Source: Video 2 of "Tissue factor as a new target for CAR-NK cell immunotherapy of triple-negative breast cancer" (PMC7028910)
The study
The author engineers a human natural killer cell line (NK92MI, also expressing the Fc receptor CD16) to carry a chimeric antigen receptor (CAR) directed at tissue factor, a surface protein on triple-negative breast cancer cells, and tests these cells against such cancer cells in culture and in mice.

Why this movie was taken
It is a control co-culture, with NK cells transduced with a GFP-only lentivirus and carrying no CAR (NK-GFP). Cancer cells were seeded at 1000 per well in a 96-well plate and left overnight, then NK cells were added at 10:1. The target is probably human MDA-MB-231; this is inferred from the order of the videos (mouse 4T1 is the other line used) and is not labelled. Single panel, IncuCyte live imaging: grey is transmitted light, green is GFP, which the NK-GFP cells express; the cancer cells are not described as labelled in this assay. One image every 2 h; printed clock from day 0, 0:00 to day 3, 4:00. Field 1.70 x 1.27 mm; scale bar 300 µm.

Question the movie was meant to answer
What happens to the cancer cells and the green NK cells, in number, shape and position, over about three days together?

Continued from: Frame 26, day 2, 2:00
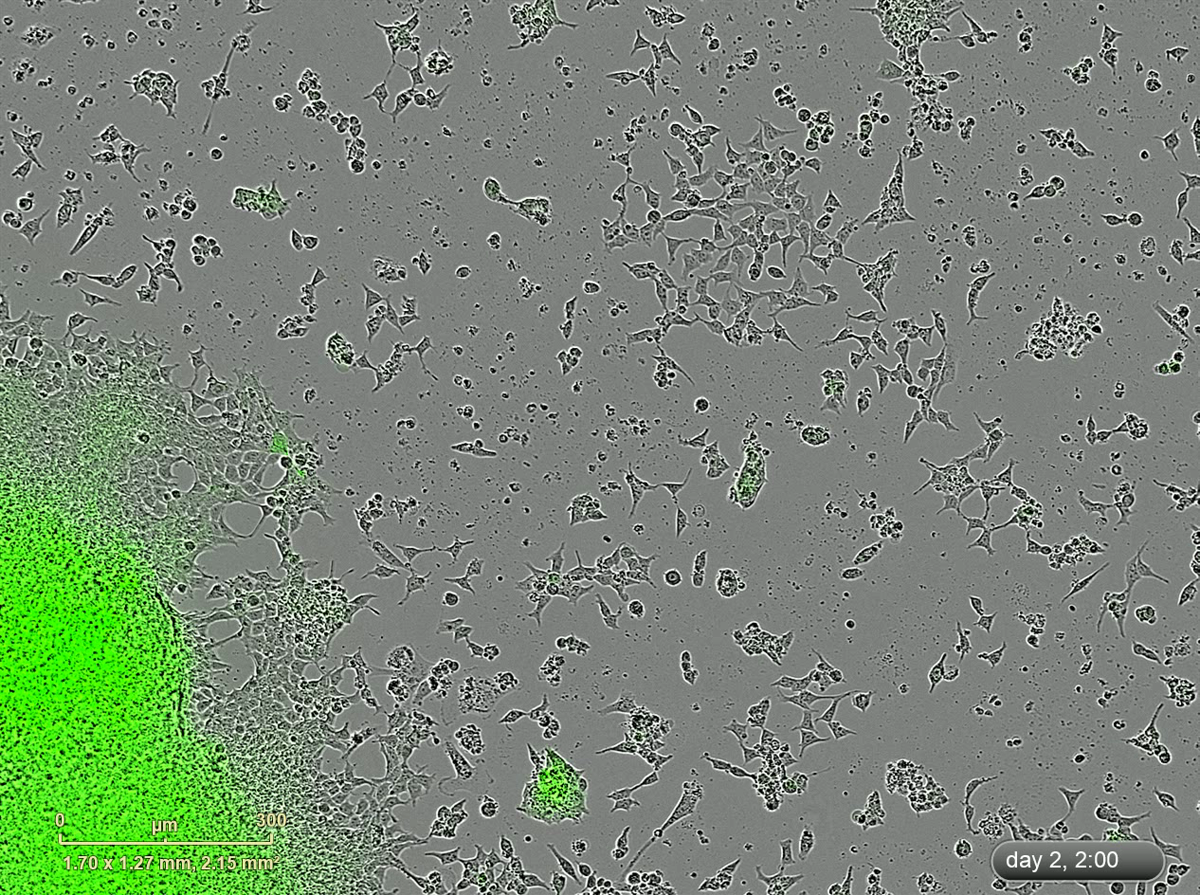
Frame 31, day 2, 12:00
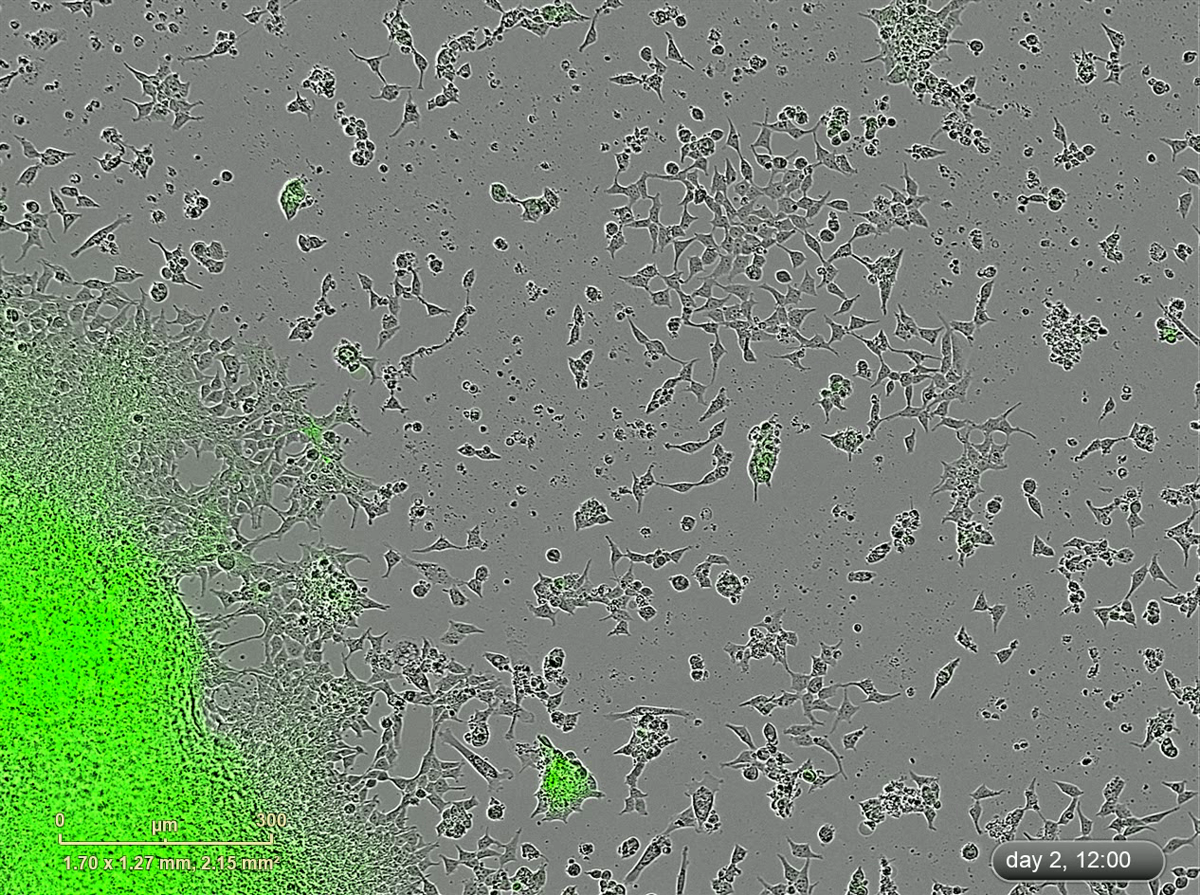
The GFP-positive sheet around the huge colony is being stretched between an almost stationary core and a rim that crawls outward. A distinctive GFP-bright patch at the rim advances about 45 µm from 2:00 to 12:00, while the steep core edge gains only about 10 µm. Gaps inside the sheet merge by about 6:00, and the cell strand bridging them on the outer side thins to a thread by 10:00 and has parted by 12:00, leaving a notch open to bare plastic. Rim migration therefore probably supplies much of the tension, with contraction adding to it.

Elsewhere cohesion and spreading still compete: one small bright cluster withdraws its projections and becomes compact, while a dimmer clump opens by 6:00 into a star of pointed cells. The central network extends toward its neighbours and partly joins them. Rounded cells within it could be dividing, dying or loosely attached.

The granular spindle contracts again into a compact body by 4:00 and stretches out anew by 10:00, now about 100 µm long and turned sideways. Its repeated cycles fit a living, crawling mesenchymal cell better than a dying one. I see no contact-linked killing.

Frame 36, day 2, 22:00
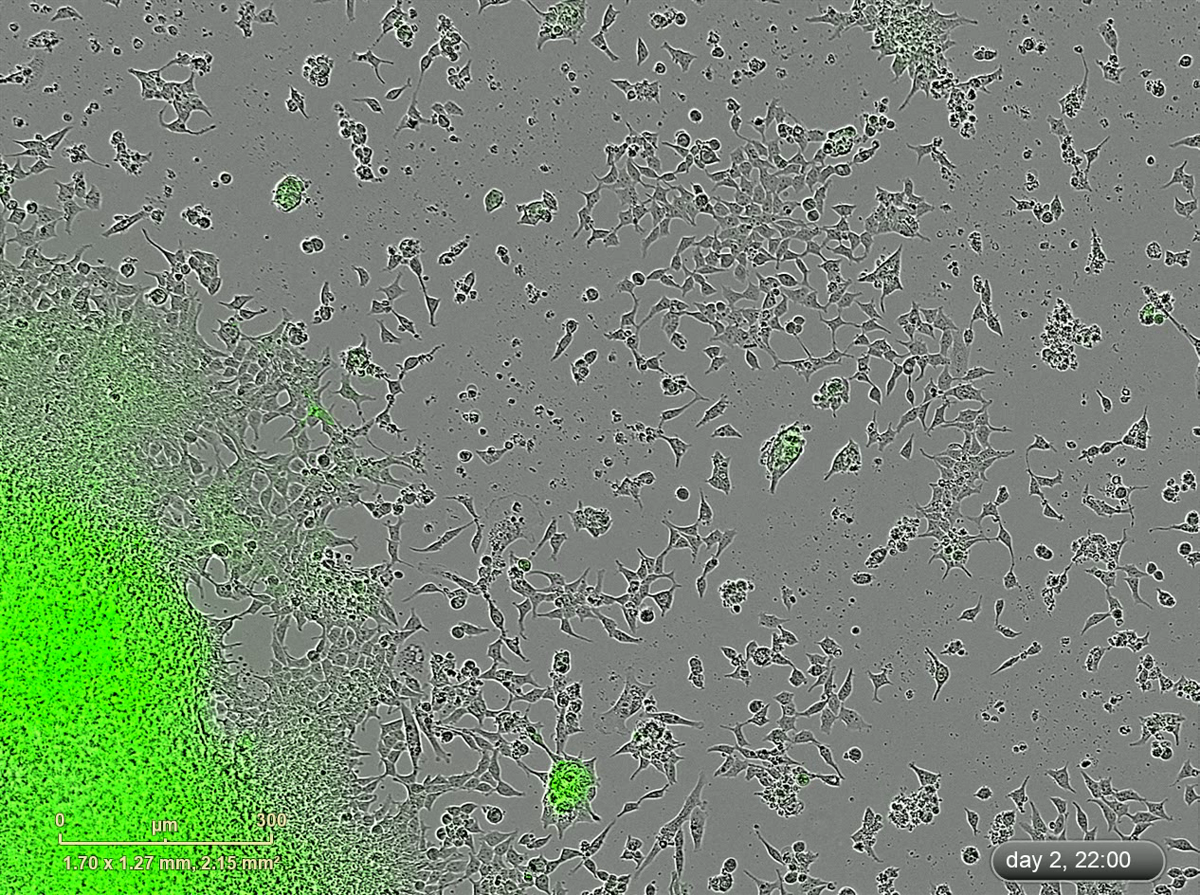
The GFP-positive sheet is now healing the openings that tension had made. The notch open to bare plastic fills with polygonal cells by about 20:00, and the upper hole, still wide at 16:00, shrinks to small spaces crossed by stretched cells. Crawling probably closes these gaps, with division possibly adding cells, so filling now outpaces opening except beside the steep core edge, where holes persist, and at the outer rim, where a new one opens by about 16:00. The core edge itself only creeps, by about 10 µm or less.

Small clusters still favour cohesion: the brightest one below the centre draws in its ragged margin by 16:00 and becomes compact, while an elongated bright cluster below the central network rounds up by 18:00, then re-elongates with a new tail by 20:00. Its repeated shape changes suggest living, contractile cells. The third aggregate, by contrast, stays spread with pointed arms. The central network becomes denser, consistent with migration or growth.

The granular spindle touches the star of pointed cells at 14:00, and by 16:00 it is a compact granular body beside it, still rounded at 22:00. Contact-induced injury is possible, but this cell has rounded and recovered before. Other isolated spindles remain attached.

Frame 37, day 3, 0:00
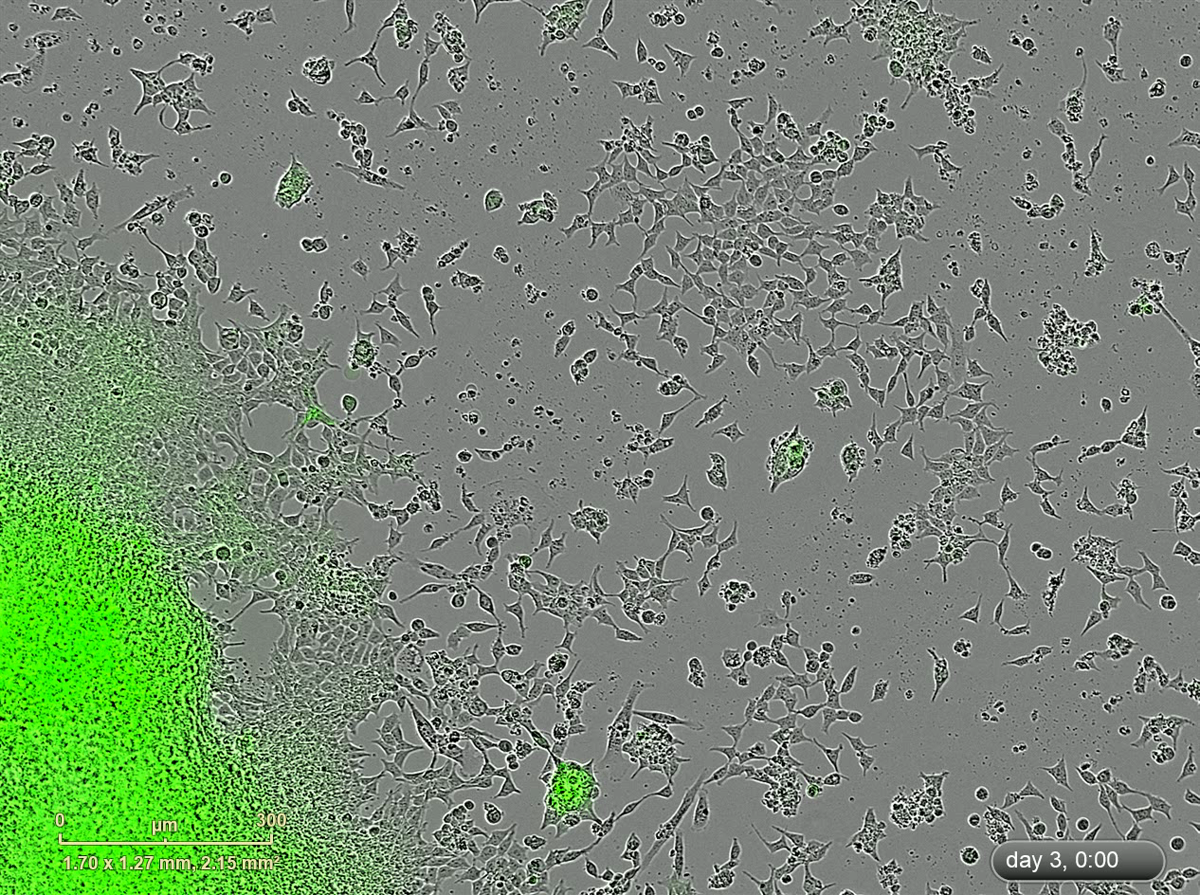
The sheet beside the huge colony is closing some gaps and opening others, so crawling, tension and probably division now act together. Next to the core, a round hole has become continuous cobblestone, while the larger opening against the edge persists and the edge itself holds still. Near the GFP-bright rim patch, small openings have widened into one smooth-bordered hole about 80 µm across, suggesting that neighbouring cells are still pulling.

A star-shaped cell just outside that patch has withdrawn its arms and become teardrop-shaped; mitotic rounding, detachment or early death all fit. Within the sheet, a round pair with a straight shared boundary could be recently divided daughters, though one frame cannot show it.

Small clusters still change shape both ways: a round GFP-positive ball turns angular, while an angular cluster beside the elongated one below the central network rounds up. A long, thin spindle about 100 µm across its tips has newly unfurled beneath a chain of round cells, where only a compact body sat two hours before, so a probable cancer cell can still spread while touching them. No contact-linked killing is evident.

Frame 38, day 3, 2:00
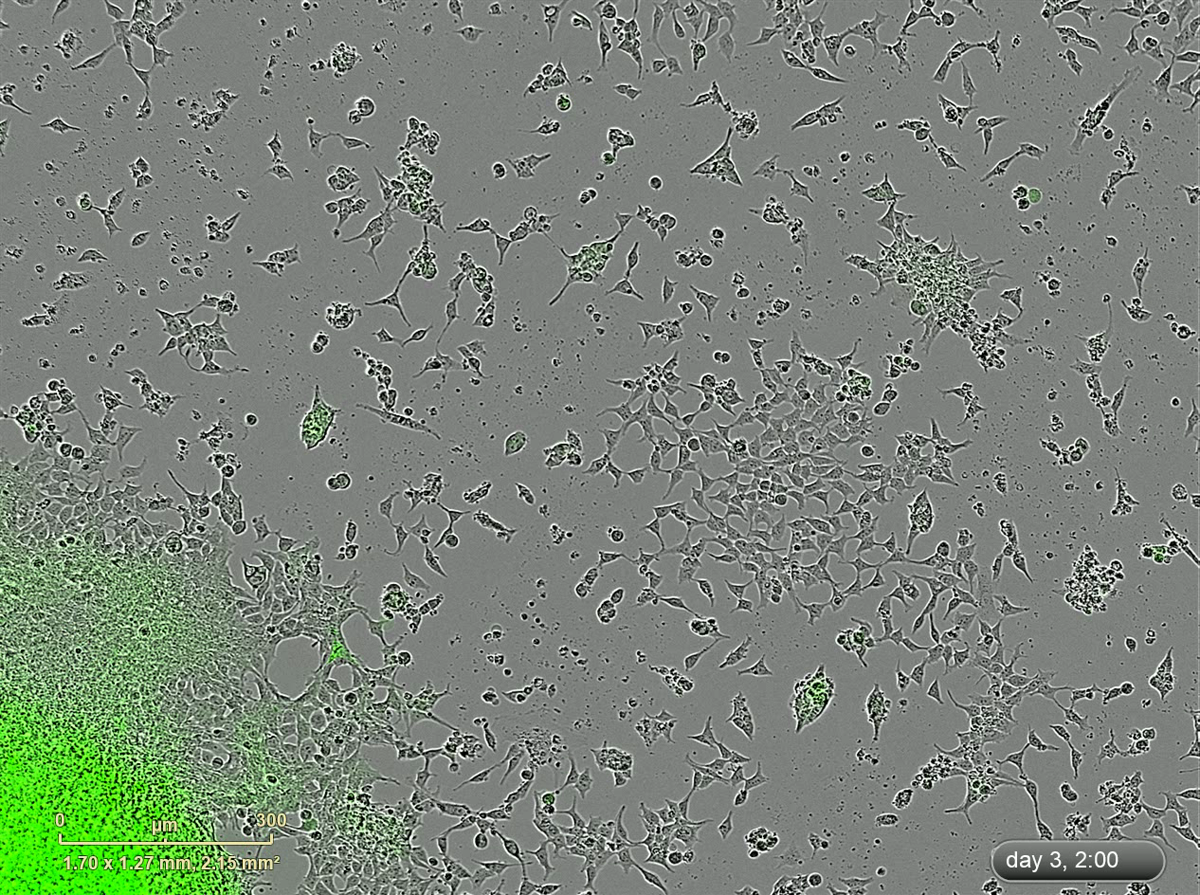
The sheet beside the huge colony is still under tension near its rim. The field has moved about 340 µm, so new or missing clusters are not biological change. The hole next to the GFP-bright patch grows from about 80 to 90 µm and rounds out, edged by taut, curved cells, while small openings appear or enlarge beside and below the patch. Contraction probably enlarges it, though crawling could contribute.

The teardrop-shaped cell has left its place; a round cell about 45 µm away may be the same one, so displacement is as likely as death. The round pair no longer shows its straight boundary: an oval space holds one dark, round body, which does not support daughter cells.

The cluster beside the elongated one below the central network, rounded up at 0:00, is pointed again, and a small ball becomes lens-shaped, so such rounding is reversible. The new spindle beneath the chain of round cells lengthens from about 100 to 130 µm while still in contact with them, which argues against rapid killing there. The granular cell stays rounded beside the star of pointed cells, its fate open.

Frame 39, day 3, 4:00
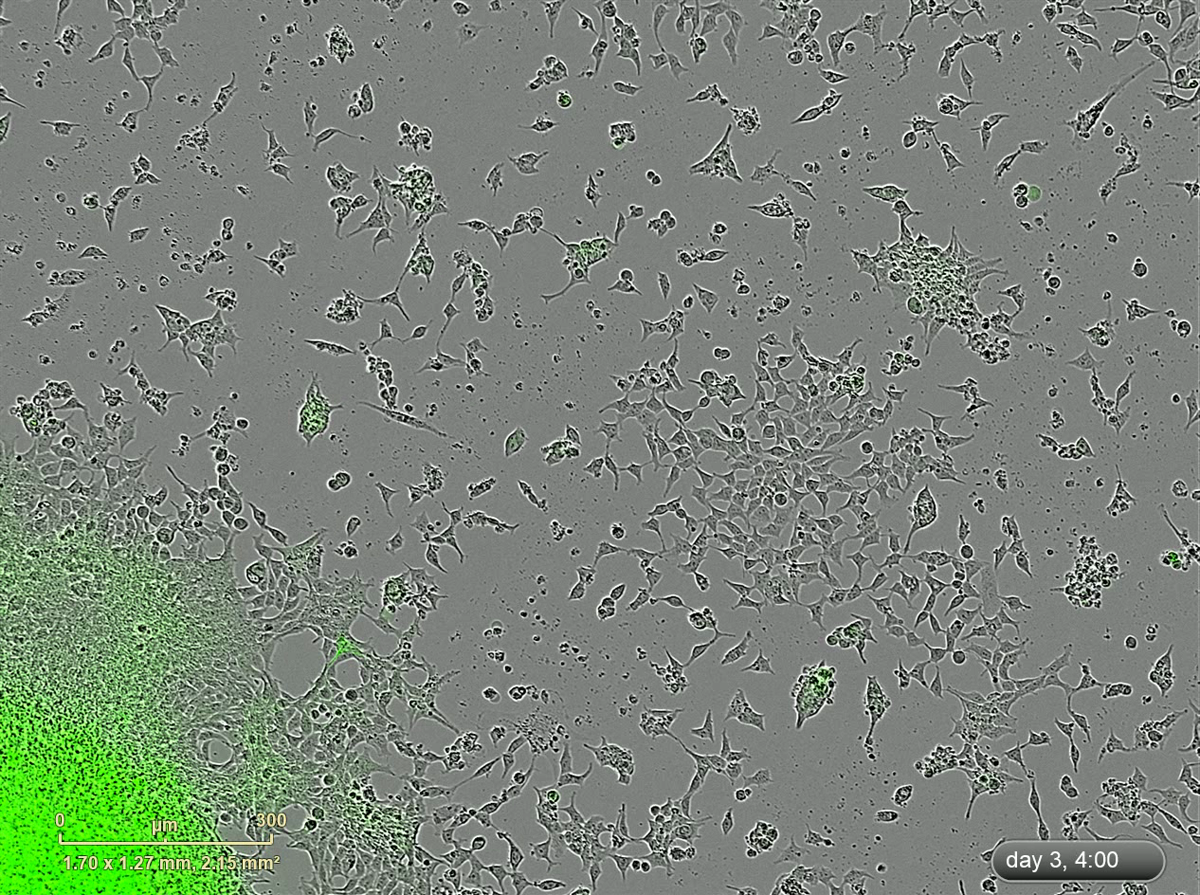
The sheet beside the huge colony still behaves as a tensioned, living layer, and with the field nearly steady these changes are local. The hole next to the GFP-bright patch stays near 90 µm with taut edges, so its opening has slowed, perhaps because pull and adhesion are nearly balanced. Another opening appears near the upper rim, while cells partly fill the space just outside the patch.

The oval space within the sheet has lost its dark, round body and is now a clearer pit ringed by curved cells. Detachment or death of that cell would fit better than division. The core edge scarcely moves.

Rounded cells are still re-spreading elsewhere: a round doublet above the third aggregate stretches into a spindle, and another compact pair beside the chain of round cells flattens into a spindle about 75 µm long. The spindle beneath that chain lengthens further, from about 130 to 145 µm, four hours after it first touched those round cells. It is probably alive. By this last frame attached spindles remain without clear contact-linked killing, consistent with weak natural recognition. Rescaled GFP and the shifting field leave the number of surviving cancer cells unresolved.

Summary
NK cells normally kill after contact if activating signals outweigh inhibitory ones. These controls lack a CAR, and CD16 needs antibody, so only natural recognition should act. At day 0, 0:00, GFP-positive cells are mostly round, single or in compact clusters, among sparse attached cells. By 10:00 the largest aggregate opens into a flat sheet, and by day 1, 6:00 most clusters bear pointed, crawling cells. Integrin grip and actin protrusion probably drive this, opposed by cohesion and actomyosin contraction: some clusters draw back together, and the third aggregate sheds a few cells from day 1, 0:00 but opens only by 16:00. The lower (later central) network rises from about 35 cells at day 0, 16:00 to 85 at day 1, 22:00, so division, with some arrivals, adds to spreading. At day 2, 0:00 the field shifts, revealing a pre-existing colony at least 500 µm across. Its core edge then creeps only about 20 µm in 22 h, while the surrounding sheet crawls, tears and partly heals. A few unlabelled spindles become blebbed bodies, but others persist or re-spread, and no killing is proven.

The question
Partly answered. GFP-positive cells change from round and clustered (day 0, 0:00) to flat, angular and networked (day 1, 6:00); their area in the field roughly triples, from about 4% to 14%, by day 1, 22:00, first mainly by flattening, later probably with growth. Attached spindles persist to the end, consistent with weak natural killing. At least two unlabelled cells probably died, one by day 0, 14:00 and one by day 1, 16:00, the second after touching GFP-positive cells; the cause is unknown. The number of surviving cancer cells is not answered: they are unlabelled, dim GFP hides after the day 2, 0:00 rescaling, and the field shifts. In two of the paper's other movies GFP-positive cells stay rounded and their area falls, but those movies are not labelled here, and judging killing still needs cancer cells alone.

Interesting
First, many GFP-positive cells flatten into cobblestone sheets, unusual for NK-92 cells, which grow as suspension aggregates (PMC11555828). They arise from balls already GFP-bright at the start, and one other movie of the paper shows the same spreading. Cancer cells that acquired GFP are therefore unlikely; adherent-growing NK cells, or adherent cells carried in with the GFP stock such as virus-packaging cells, remain possible. I am confident of the shape and origin, not the identity. Staining for CD56 and CD45, genotyping the stock, and NK-GFP cells alone would decide it.

Second, holes in the sheet beside the colony close in some places (by day 2, 22:00) and open in others; one grows to about 90 µm by day 3, with taut, curved borders, while a rim patch crawled about 45 µm outward in ten hours. This suggests actomyosin tension competing with crawling, with moderate confidence; cell loss could contribute. Blebbistatin or laser cuts, with faster imaging, would test it.

Third, rounding is often reversible: small clusters spread and round up, and one granular spindle contracts and re-extends at least twice. Yet another spindle's blebbed remnant never re-spread while in view. Rounding alone is thus a poor sign of death, and persistence a better one. I am fairly confident of the reversibility, less of the mechanism. Live caspase reporters and integrin blockade would separate death from detachment.

